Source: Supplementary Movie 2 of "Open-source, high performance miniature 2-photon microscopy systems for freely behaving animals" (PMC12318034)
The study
The authors build a roughly 4 g head-mounted two-photon microscope with two on-board detectors and test it in several brain regions of freely behaving mice.

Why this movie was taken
It is the test in retrosplenial cortex, viewed through a cortical window, where apical dendrites of pyramidal cells lie in the same imaging plane as the cell bodies. Layer 2/3 neurons express virally delivered GCaMP6f (green, brighter when calcium rises); mCherry (red) is an activity-dependent cFos reporter. Top left: the microscope image, motion corrected, with a rolling average of about 1 s and a maximum projection of about 0.5 s; display brightness is deliberately set high. Top right: synchronised overhead view of the tethered mouse in its chamber, with extracted position and motion overlaid and a clock in seconds. Middle: traces from individual regions of interest. Bottom: animal speed (cm/s). The clock runs about 613 s. No scale bar; the free-behaviour field is generally about 308 µm × 308 µm.

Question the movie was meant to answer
What do the green and red signals in cell bodies and dendrites do over time while the mouse behaves freely, and how steady is the image?

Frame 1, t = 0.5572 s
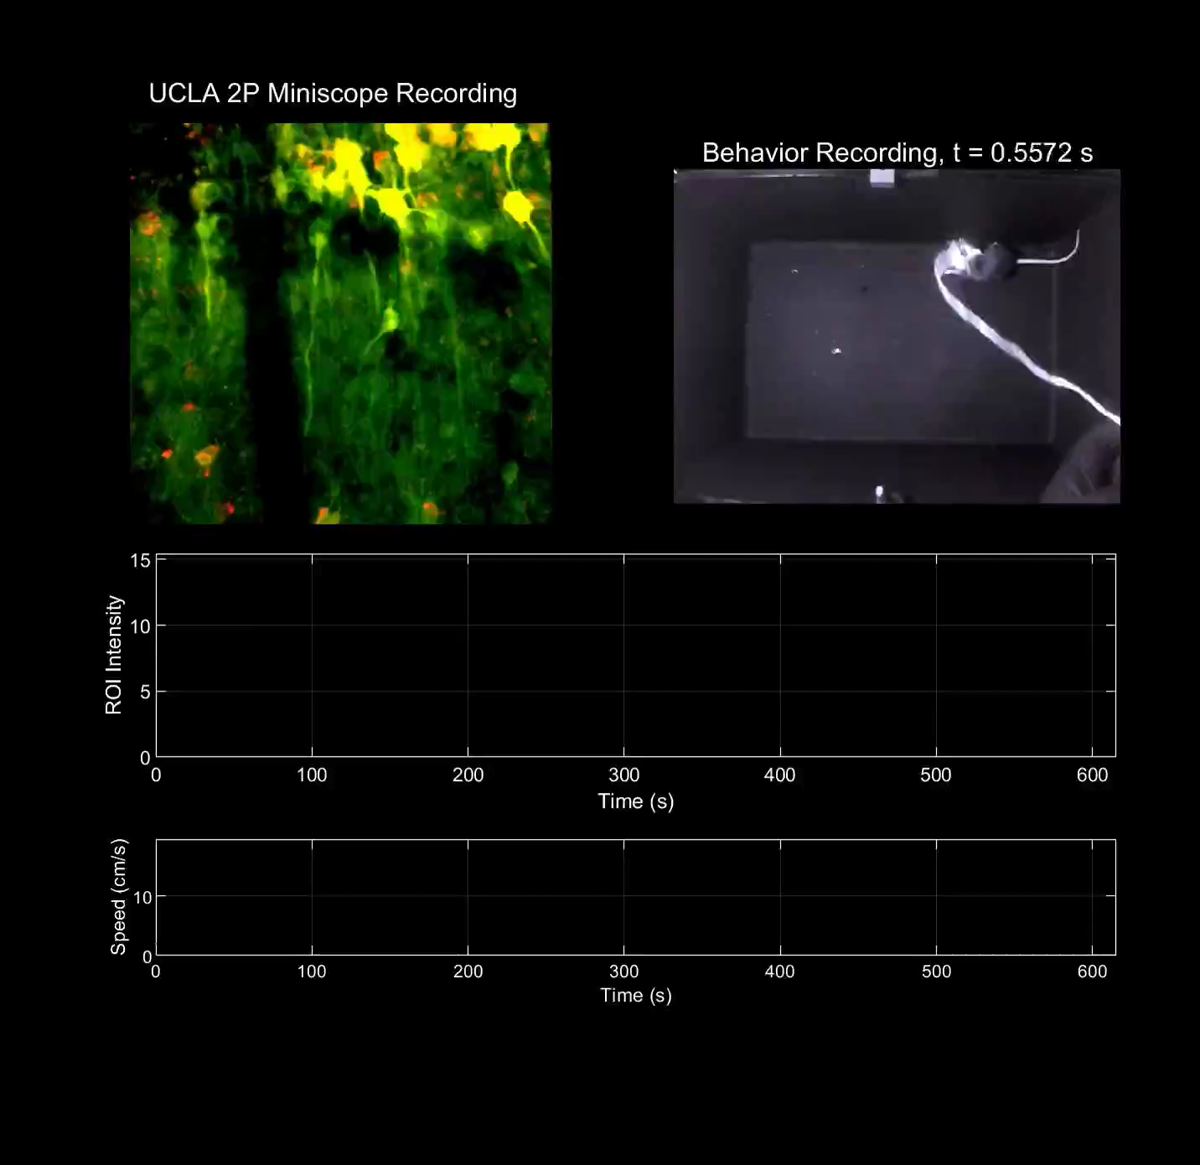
Retrosplenial cortex helps an animal combine self-motion, heading and landmarks, and here its layer 2/3 pyramidal neurons are filmed as a mouse moves about. Because this cortex folds down along the midline, each cell's apical dendrite can lie in the same plane as its soma. The frame shows this: bright somata cluster along one edge and send thin, roughly parallel dendrites across a dimmer neuropil of fine processes.

When a neuron fires, calcium enters through voltage-gated channels, and back-propagating spikes or dendritic inputs can also raise it in the dendrite. GCaMP6f reports this within fractions of a second, though averaging here blurs it to about a second. The mCherry cFos reporter depends on transcription, translation and fluorophore maturation, so it marks activity from hours earlier and should barely change in ten minutes.

At the start, several clustered somata are bright in both detectors, which could mean two markers or strong GCaMP6f light spilling into the mCherry detector, while scattered cells show mainly mCherry. The raised display gain saturates the brightest cells, so their brightness alone cannot establish firing or strong cFos induction. The long dark band is probably the shadow of a surface blood vessel, which absorbs light. The tethered mouse is beside the chamber wall, with what looks like a hand at the corner. Activity and speed traces are still empty, so this is only a baseline.

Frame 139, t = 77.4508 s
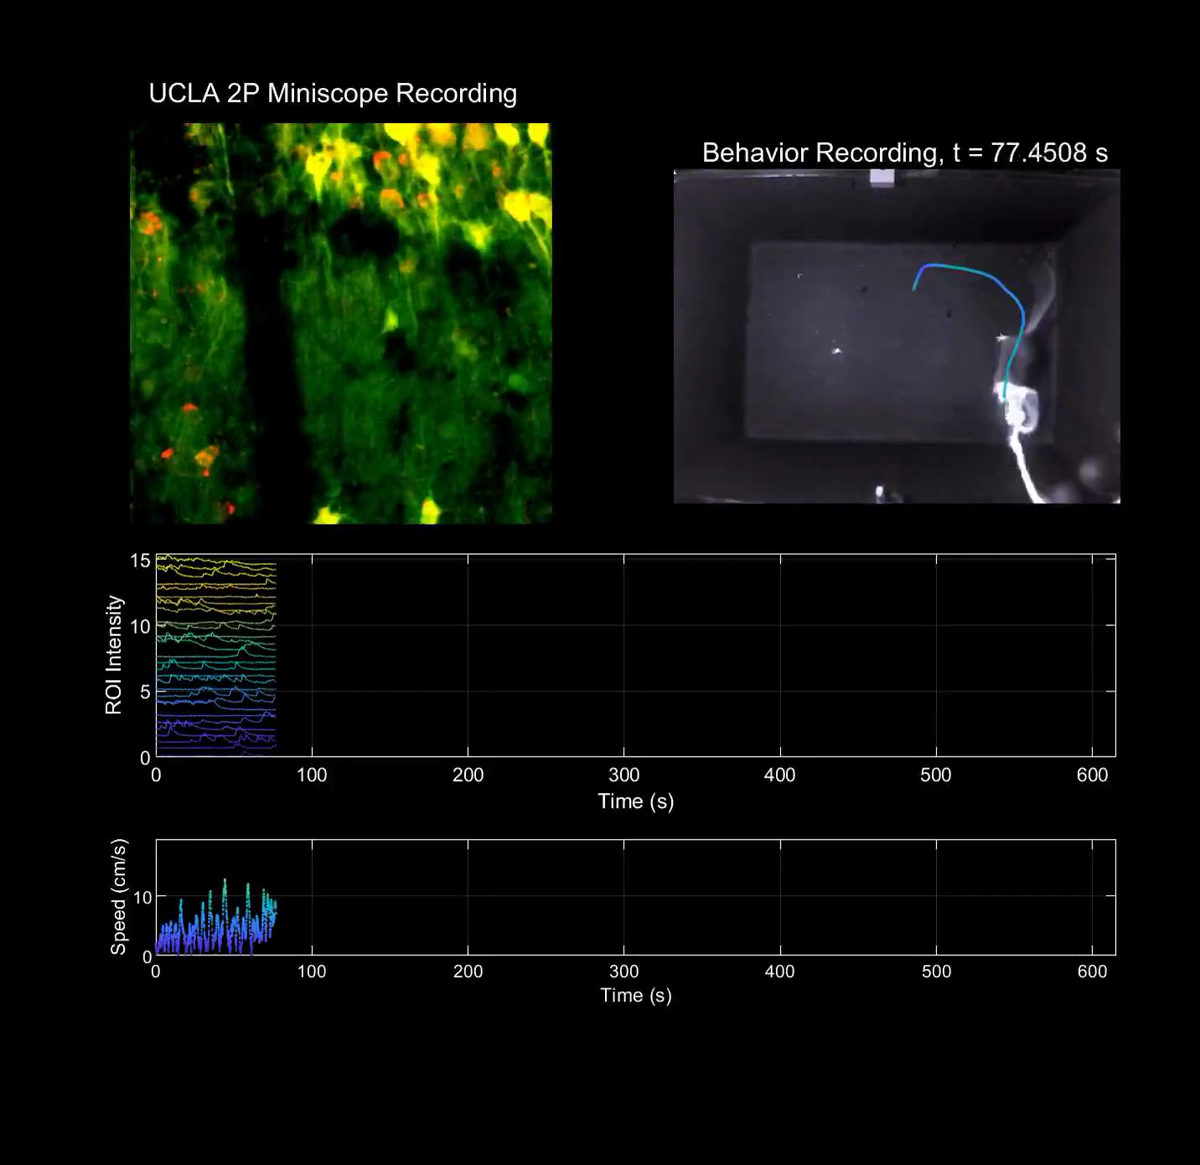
Retrosplenial activity starts broad and then becomes sparser, with neurons taking turns as the mouse walks circuits of the chamber in bouts reaching about 13 cm/s. For the first 35 s or so about a fifth of the crowded soma layer is near saturation with GCaMP6f; by about 45 s this has halved, although walking continues. Near 34 s a large soma beyond the vessel fills together with a long descending dendrite.

At about 52 s, a pyramidal cell just below the soma layer brightens from its soma along a long apical dendrite, then fades by 65 s. Soma and dendrite rising together suggests a burst of spikes back-propagating into the dendrite, although dendritic input could contribute and the averaging hides which came first. The traces rise asynchronously, which argues against whole-field motion as the cause, and no simple link to speed is evident.

The mCherry-positive cells and the vessel shadow hold their places, so the image stays well registered. Where GCaMP6f has fallen in the crowded layer, mCherry cells now stand out. Active somata and even thin dendrites gain apparent mCherry signal within about a second, too fast for cFos-driven expression, so some GCaMP6f light probably bleeds into the mCherry detector.

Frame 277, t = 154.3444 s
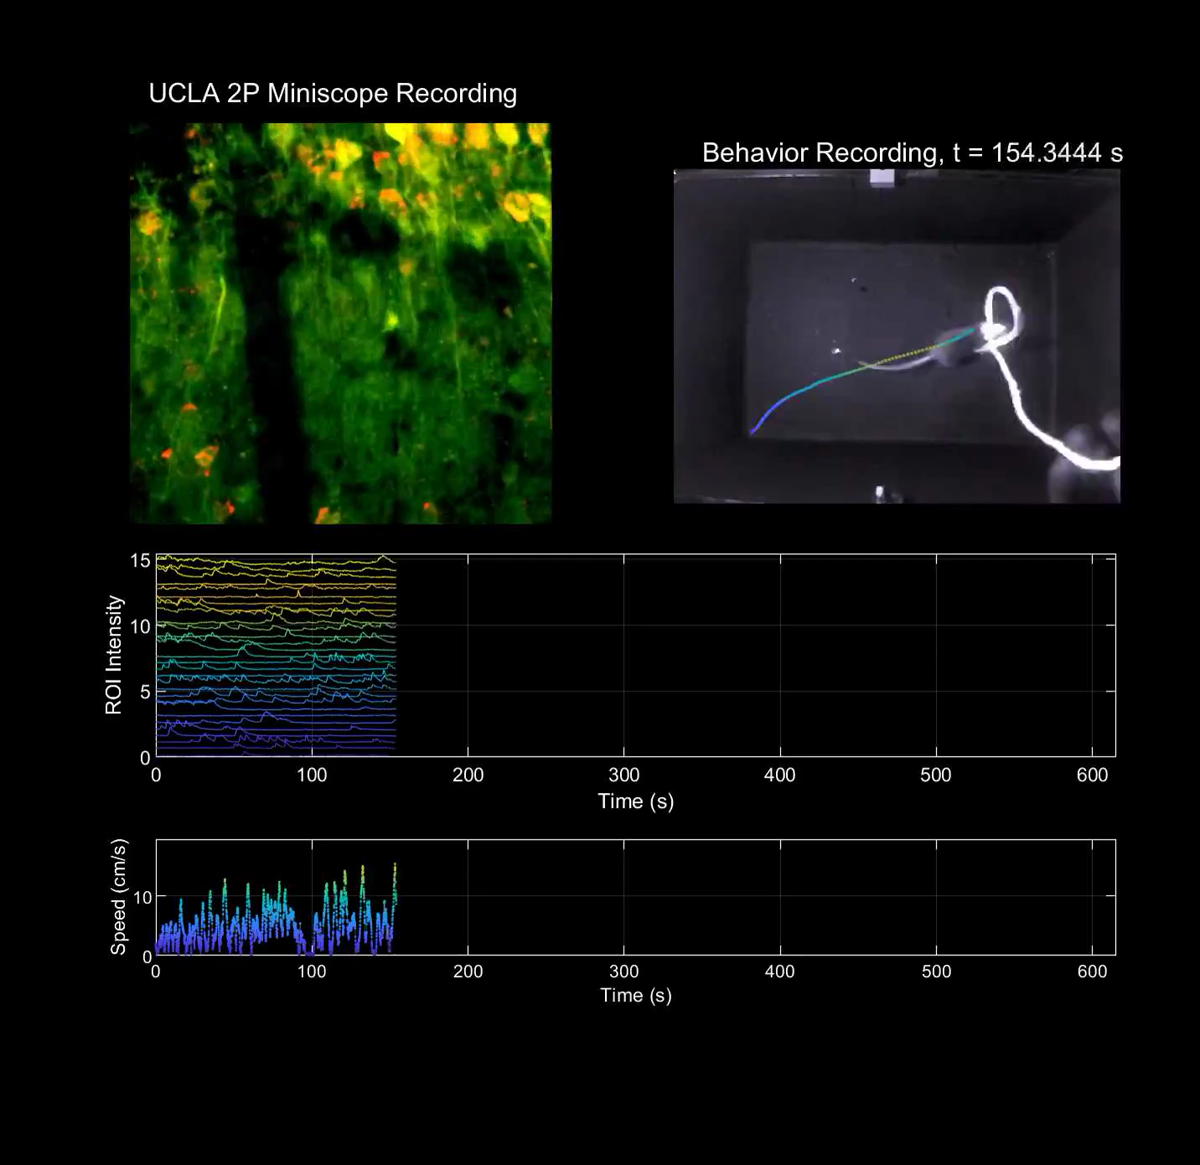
Retrosplenial neurons keep trading activity as the mouse slows almost to a stop at about 95-100 s, then runs in faster bouts of up to about 15 cm/s. Individual traces still rise at separate times, so movement alone does not set when these cells fire, though heading or place could contribute.

Not every dimming here is neural. From about 84 to 95 s the neuropil falls to about two thirds of its brightness, several crowded mCherry somata dim as well, and the vessel shadow broadens by about a quarter. mCherry cannot change that fast, so a small axial shift or a dilating, more absorbing vessel probably contributes to the quiet look of the soma layer. Several long dendrites nevertheless stand out at 85-91 s and have dimmed by 103 s, so they carry real calcium signals.

At 154 s a thin process beside the vessel is bright with no equally bright soma attached. Its soma probably lies outside the plane, although a local dendritic calcium event is possible.

Two somata far from the crowded layer lose their strong GCaMP6f signal by 154 s, leaving mCherry visible. Bleed-through would fall along with GCaMP6f, so these cells probably do carry the cFos reporter. mCherry cells stay registered laterally even through the fast runs and while a hand holds the tether.

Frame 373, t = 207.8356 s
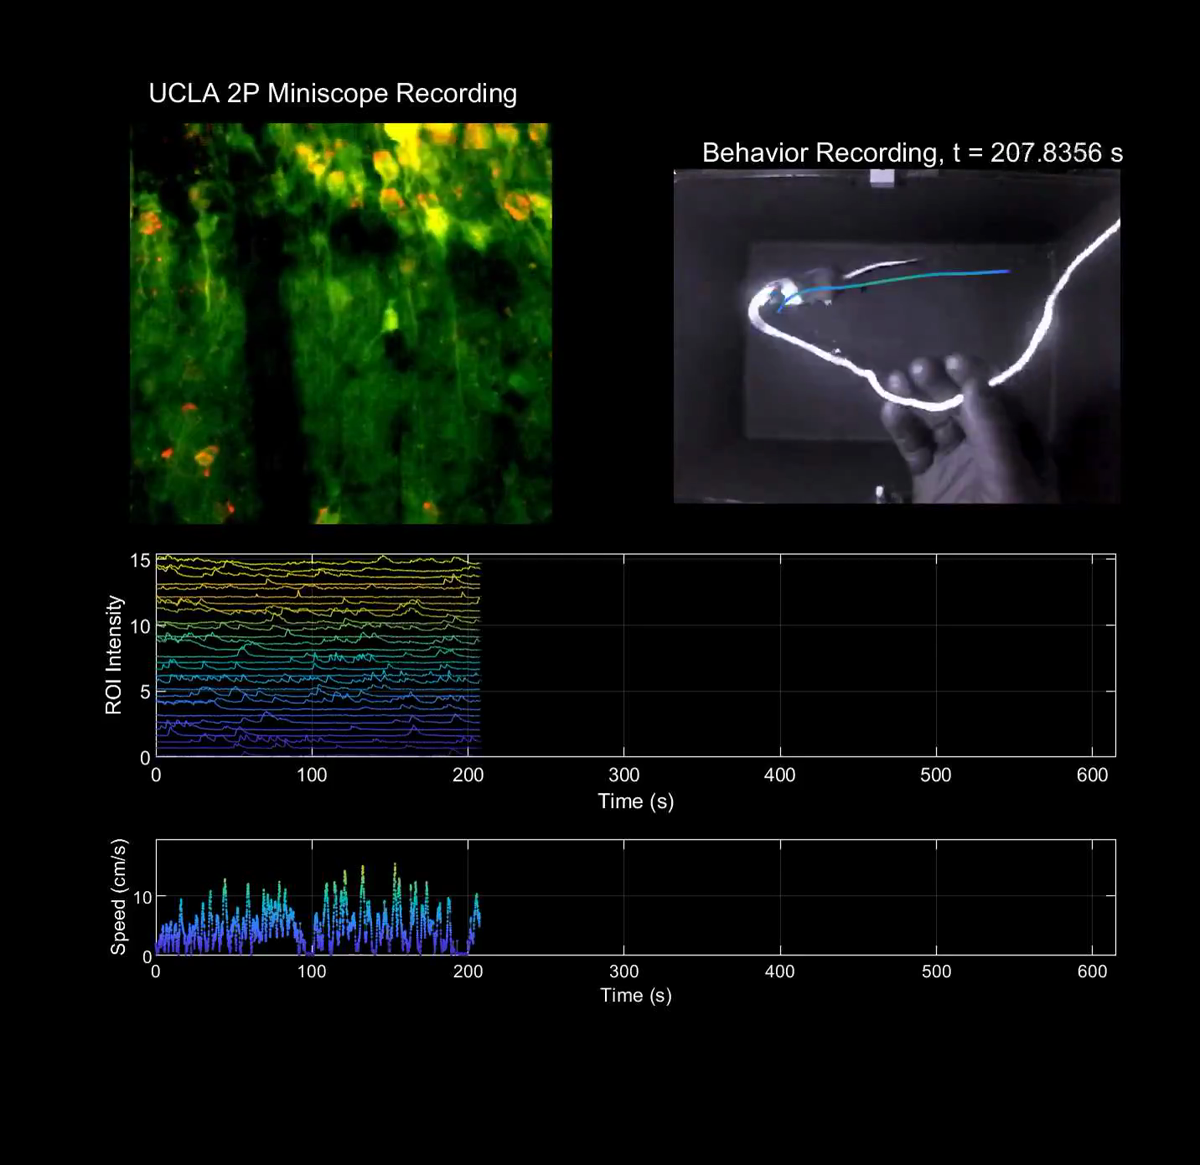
Retrosplenial pyramidal cells now sometimes fire together. At 161-165 s, two somata on opposite sides of the vessel shadow brighten within seconds of each other, each with a long dendrite filled through the neuropil, while the crowded soma layer is also bright. One is the large soma beyond the vessel and the other the cell below the soma layer that was active near 52 s, so the same cells are recruited again. Several traces rise around then, and again near 190 s, so activity is less strictly turn-by-turn than I suggested; shared input or chance overlap could explain it.

By 172 s both are dimmer, and a soma-dendrite pair at the lower edge of the crowded layer and a soma on the far side of the vessel are lit instead. The neuropil and some mCherry cells dim briefly at 170-175 s and the vessel shadow broadens, so part of the loss is optical, but cells that brighten against it are truly active. Whole-cell filling again fits spike bursts invading the dendrites.

At 190 s an mCherry-positive soma far from the crowded layer flares with GCaMP6f, and by 199 s it is well on the way back to mainly mCherry. This strengthens the case that it carries the cFos reporter and can still be recruited now.

The mouse pauses around 192-200 s, then runs at up to about 10 cm/s, without one uniform response across the cells. The mCherry somata stay registered laterally.

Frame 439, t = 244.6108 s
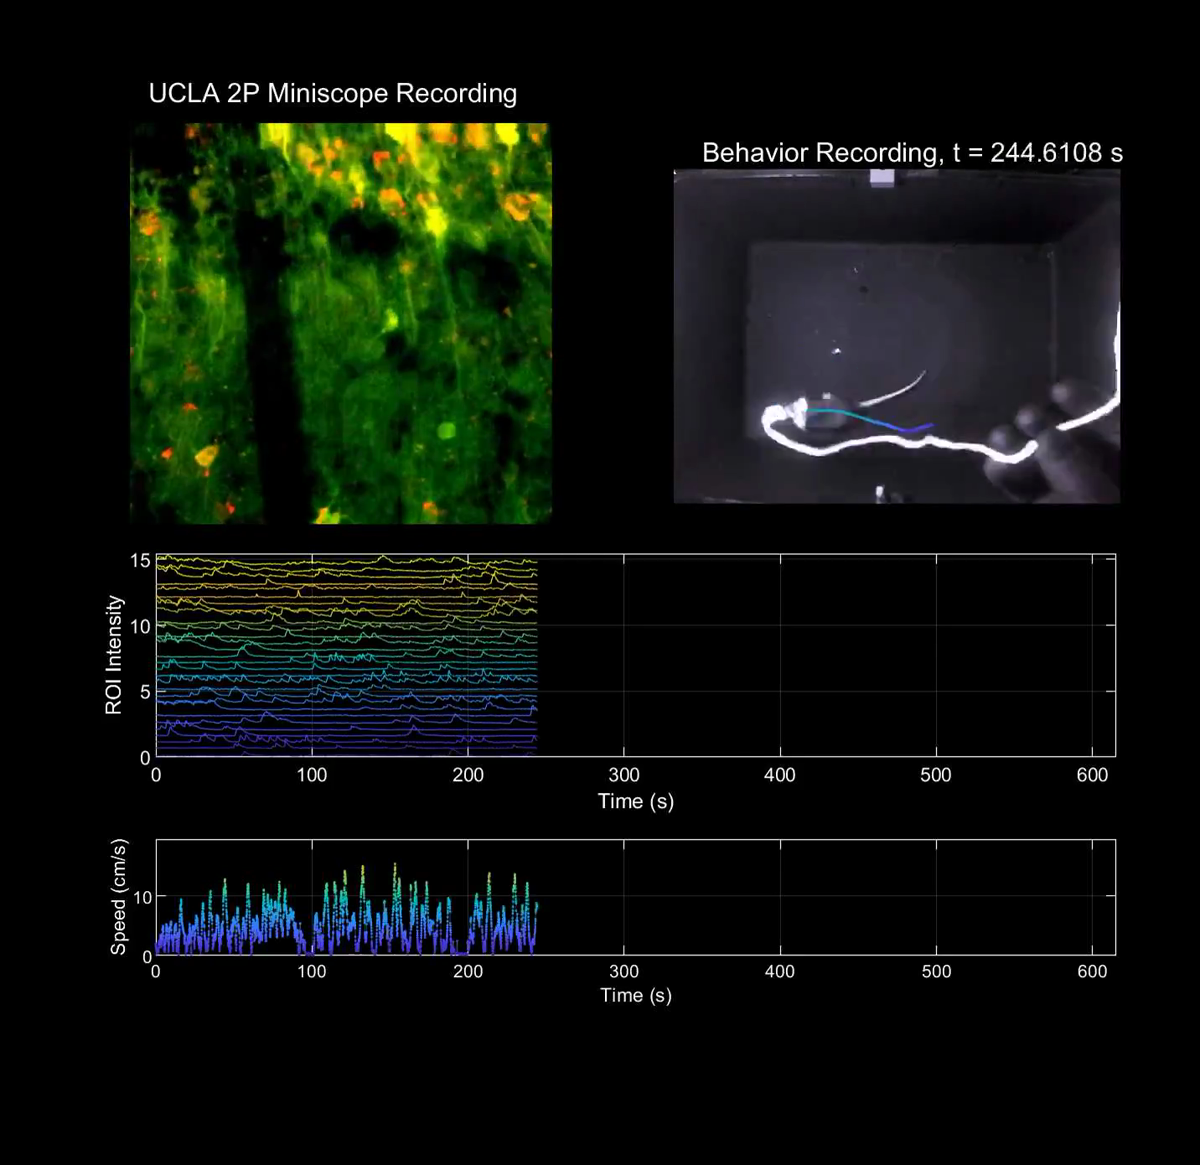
A few retrosplenial neurons now stay active for many seconds, while others fire more briefly. An mCherry-positive soma at the edge of the crowded layer gains strong GCaMP6f signal by about 214 s, stays high until about 228 s, then declines gradually and is mainly mCherry again by 244 s. Isolated somatic transients in this movie take roughly 5-10 s to halve, so the plateau probably needs repeated firing but the long tail need not. The mouse ran, turned and reversed direction meanwhile, arguing against narrow heading tuning as the only drive.

The rounded soma in the open neuropil, which has been bright on and off since the start, is prominent around 226-239 s, then dims.

At 237 s the large soma beyond the vessel fills again with its long descending dendrite, the pair that fired at 161 s. The dendrite passes an mCherry cell that brightens separately within about 2 s. The dendrite halves in about 4 s and its soma a little more slowly, as expected if thin branches clear calcium sooner.

From about 240 s a disc-shaped cell lower in the neuropil appears, peaks within 2 s and is fading by 245 s. It shows no dendrite and no mCherry, so it may be an interneuron or a pyramidal cell whose dendrite leaves the plane.

The mCherry somata hold position through runs of about 14 cm/s.

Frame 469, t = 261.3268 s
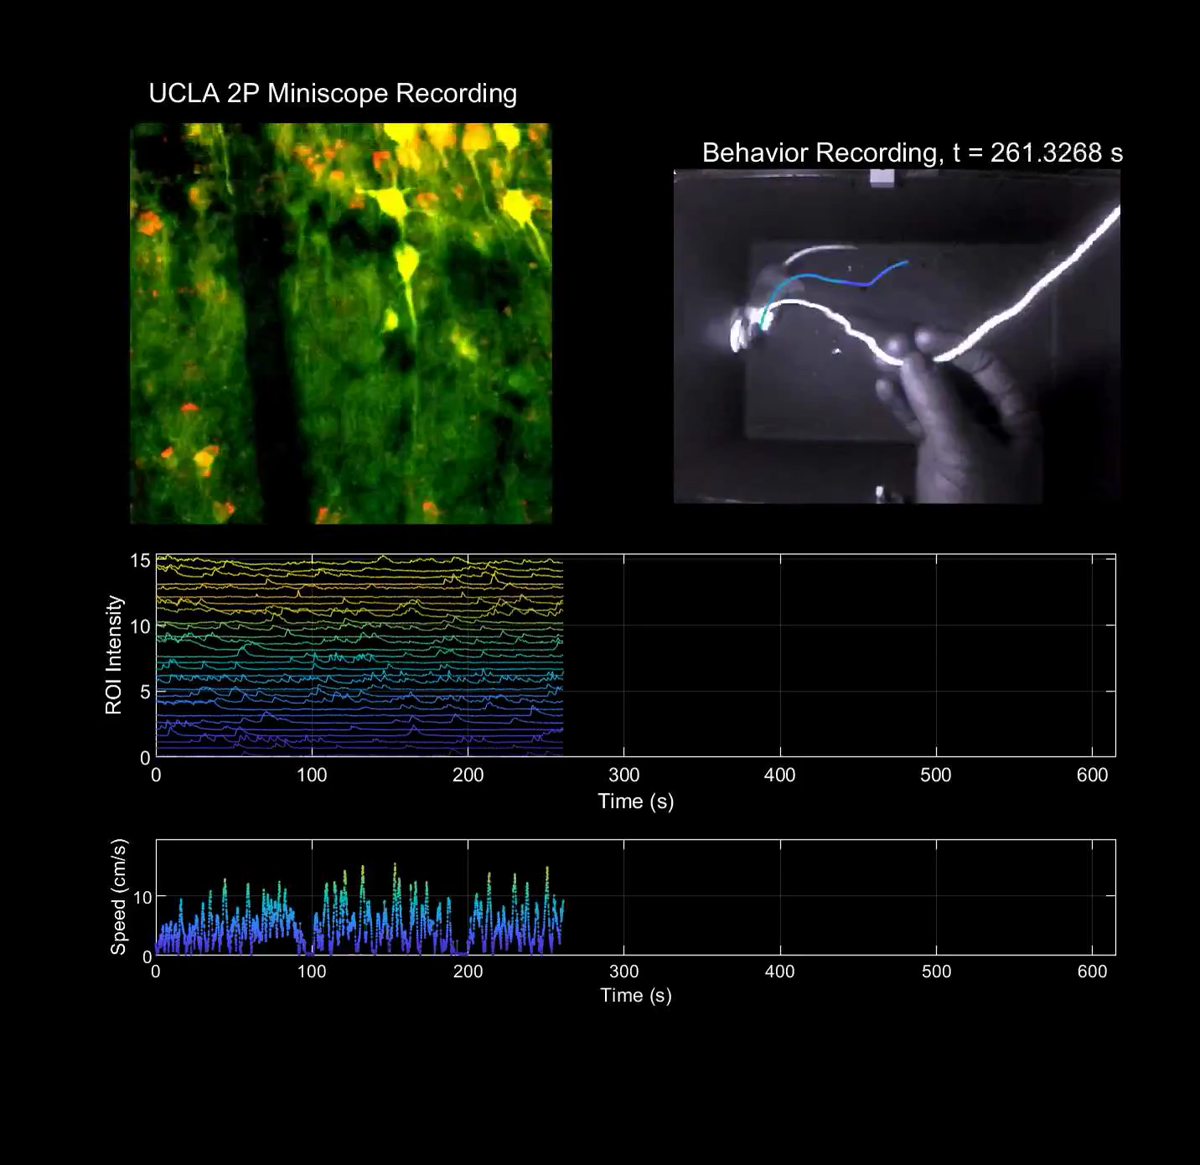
Neighbouring retrosplenial pyramidal cells join in one after another and stay active together. At about 248-250 s, as the mouse turns out of a corner, the soma just below the crowded layer that fired near 52 and 163 s lights up again, and its descending dendrite soon stands out across the neuropil. It is bright in each sample through a dash peaking near 15 cm/s, a turn at the far end and the return. Such persistence fits repeated firing and argues against a simple speed signal.

A soma just above it brightens from about 256 s, and by 259 s its proximal dendrites show in a star shape. A cell nearer the field edge fills its branches too, and a soma lower in the open neuropil on that side brightens from about 253 s. The star-shaped and field-edge cells had been mainly mCherry-labelled at 244 s, so probable cFos-reporter cells are again being recruited. Shared input could explain the overlap, but one pass cannot separate place, heading or chance.

Meanwhile the disc-shaped cell fades, and an mCherry cell beyond the vessel peaks around 250-252 s, then dims. The whole neuropil and the mCherry landmarks also dip briefly at 255-257 s, just as the mouse stops and turns, so a small axial shift or vessel change is likely then. The new cells brighten against that dip, so their activation is real.

